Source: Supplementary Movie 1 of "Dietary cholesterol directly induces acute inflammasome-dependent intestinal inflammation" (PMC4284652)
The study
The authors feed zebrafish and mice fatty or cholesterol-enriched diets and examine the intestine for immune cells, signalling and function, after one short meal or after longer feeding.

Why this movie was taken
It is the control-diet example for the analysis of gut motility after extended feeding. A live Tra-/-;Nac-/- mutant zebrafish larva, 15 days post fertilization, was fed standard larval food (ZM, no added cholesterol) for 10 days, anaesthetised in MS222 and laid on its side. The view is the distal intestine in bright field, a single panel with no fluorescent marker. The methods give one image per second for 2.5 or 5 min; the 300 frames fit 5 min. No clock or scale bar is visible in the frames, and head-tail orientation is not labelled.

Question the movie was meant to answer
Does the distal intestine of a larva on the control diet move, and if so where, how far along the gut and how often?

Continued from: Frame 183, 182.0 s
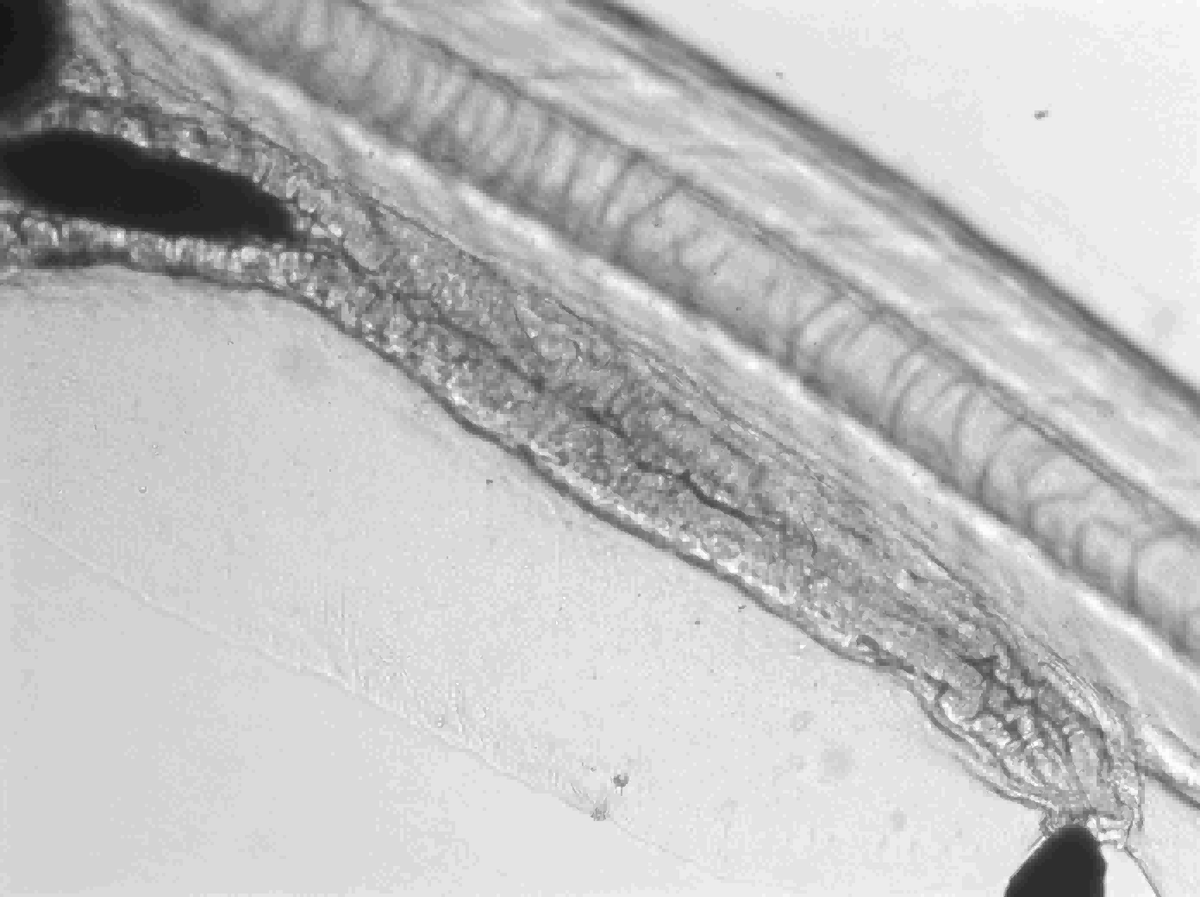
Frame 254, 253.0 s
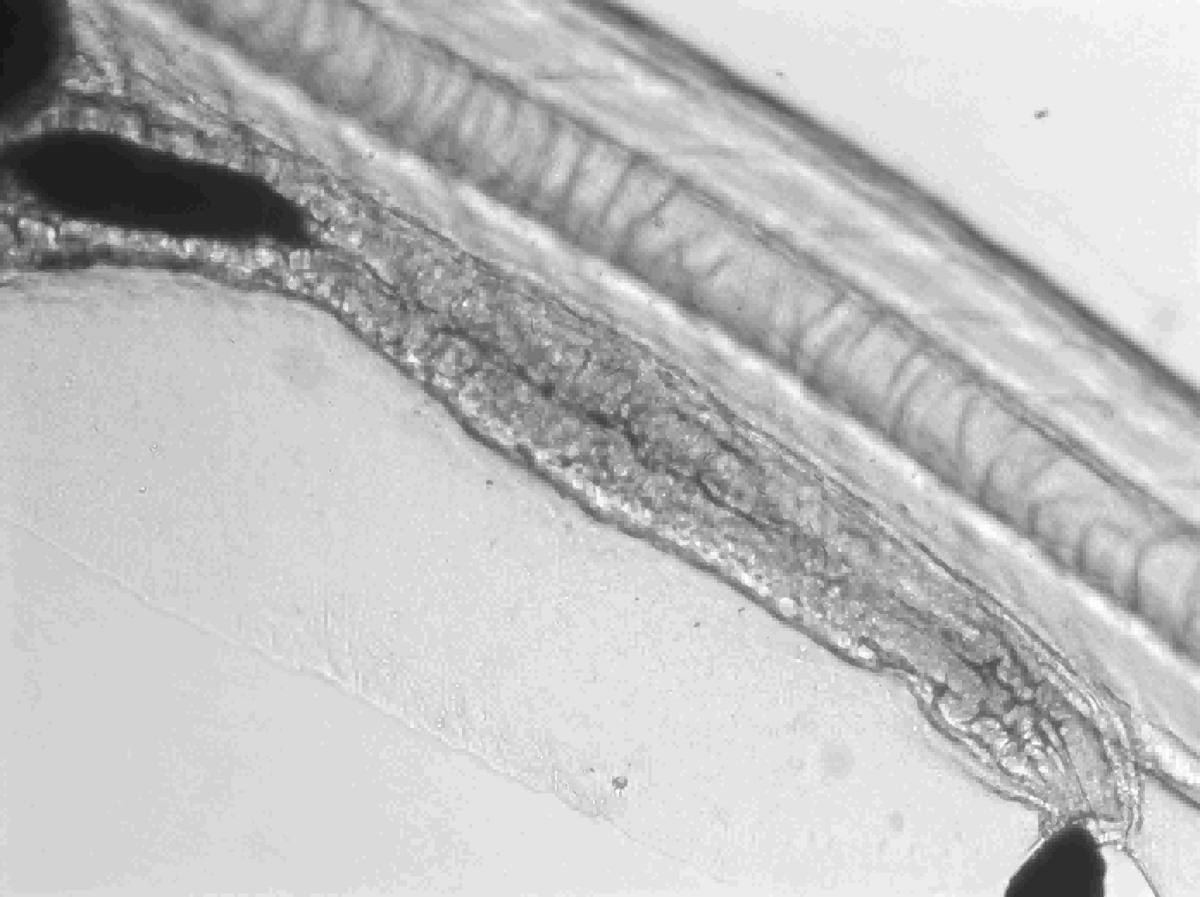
The distal gut completes two more waves on the same schedule, with no visible sign of fatigue. The contraction starting at 182 s draws in the wall just past the bolus tip by about 189 s, passes mid-gut at about 200 s and gathers the folds inside the vent at about 208 s. In the next, a ventral step forms just past the bolus tip at 226 to 230 s. A sharp lumen crease then appears mid-gut at about 235 s and has slipped vent-ward by 244 s, and the folds inside the vent gather by 248 s. Successive waves again come about 37 s apart, and crossing most of the segment takes about 20 s. This persistence favours an intrinsic pacemaker, probably interstitial cells driving the muscle, although surviving nerve activity is not excluded.

Beside the bolus, the headward ripples return strongly from about 190 s, again every 12 s or so. Every third one leaves the region of the bolus tip as a vent-ward wave sets out, so one site may launch movements in both directions. The bolus nods vent-ward with each ripple as the wall closes in at its head end. One such movement, at 215 to 220 s, also pulls the gut beyond it toward the vent while the notochord stays still.

The bolus tip now lies slightly closer to the vent than at 182 s, by well under a tenth of the bolus's length. That is within its usual rocking, so lasting transport is not shown. The mass at the vent stays put, so repeated waves reach the terminal gut without visible expulsion.

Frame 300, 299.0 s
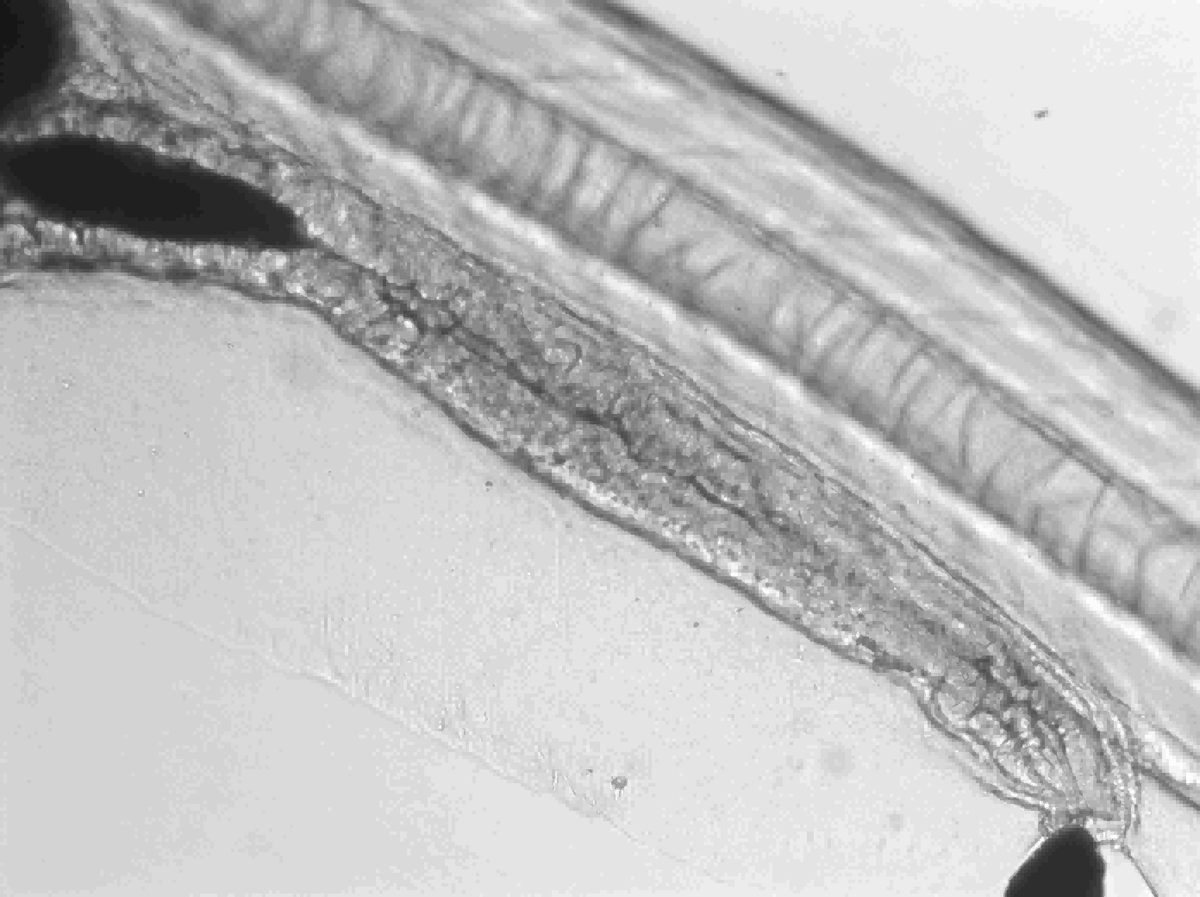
The distal gut runs one more contraction and starts another as the recording ends, so its rhythm persists for the full five minutes. The ventral wall forms a step just past the bolus tip by 268 s, with a sharp lumen crease farther along. That crease shifts vent-ward by 276 s, and the folds inside the vent gather by 284 s as the wall behind smooths out. At 299 s dark creases gather beyond the bolus tip, much as at 36 and 182 s. Dividing those gaps into whole cycles gives 36 to 39 s each, so any slowing is slight.

This larva's control baseline is therefore eight completed vent-ward waves in five minutes, about 1.6 per minute, running from near the bolus tip to the terminal gut. No vent-ward wave is seen arriving along the wall beside the bolus, where weaker ripples run headward instead, so the region of the bolus tip is probably where these waves begin. A small wave hidden by the stretched wall cannot be excluded.

The bolus tip ends essentially where it was at 253 s and the mass at the vent has not moved, so regular contraction, probably pacemaker-driven, need not mean visible transport.

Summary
The distal intestine is an epithelial tube wrapped in thin smooth muscle, which contracts rhythmically here even though MS222 keeps the body still. Each cycle starts visibly near the tip of a food bolus, where the ventral wall draws into a step, probably through circular contraction. The squeeze moves toward the vent, pressing the epithelial folds together and shifting the lumen crease, and gathers the terminal folds about 20 s later. The wall behind then relaxes, and the tissue the wave drew vent-ward springs back.

Eight waves cross the gut between bolus and vent. Just beyond the bolus, the wall moves inward at about 12, 46, 83, 121, 158, 194, 231 and 270 s, and a ninth begins as the movie ends. The spacing is even, 34 to 39 s. A second, faster movement runs the other way: shallow ripples travel headward along the wall beside the bolus about every 12 s, clearest at 50 to 105 and 190 to 265 s, and the bolus rocks in step with them. The bolus ends slightly headward of its position at 0 s, having lost most of that ground in the first 20 s. The mass at the vent stays put. Pacemaker cells, enteric nerves or both could drive these rhythms; the movie cannot separate them.

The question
This movie answers it clearly for this larva and region. The distal intestine moves, with waves running vent-ward from near the bolus tip to just inside the vent, essentially the whole visible segment beyond the bolus. The best sequences are 9 to 36, 114 to 141, 155 to 175, 189 to 208 and 226 to 248 s. They average 37 s apart, or 1.6 per minute, and take about 17 to 25 s to cover three-quarters of the distance from bolus tip to vent. That rate fits the regular vent-ward movements reported in anaesthetised larvae at 7 days, 1.7 per minute, with or without a bolus (PMC8821699).

The answer is partial for gut headward of the field, and for absolute speed, since there is no scale bar. One larva cannot define the control range or show a diet effect.

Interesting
Waves pass without visible transport. They begin at or beyond the bolus tip and so cannot push it from behind, and the wall recoils after each. They may correspond to slow waves, which PMC8821699 distinguishes from the rarer, stronger reflex that expels a bolus. The lack of net transport is clear over five minutes; the reason is a guess. Smooth-muscle calcium imaging with beads, followed for longer, would test it.

Two rhythms meet at the bolus tip. The headward ripples come about three to each vent-ward wave, and from 190 to 265 s every third ripple leaves as a vent-ward wave starts. One site may feed both directions, with only some beats passing toward the vent. The timing and direction are fairly certain, the shared source is not; wide-field imaging, with local block of pacemaker cells or nerves, could test it. A brief vent-ward pull on the gut at 215 to 220 s belongs to this faster rocking rather than to a body shift, because the notochord stays still.

The terminal folds gather repeatedly while the vent mass stays put, so outlet control may be separate from the wave. Confidence is low, since the mass could simply be stuck outside. Imaging smooth-muscle calcium at the vent during defecation, with and without enteric nerve block, would test this.

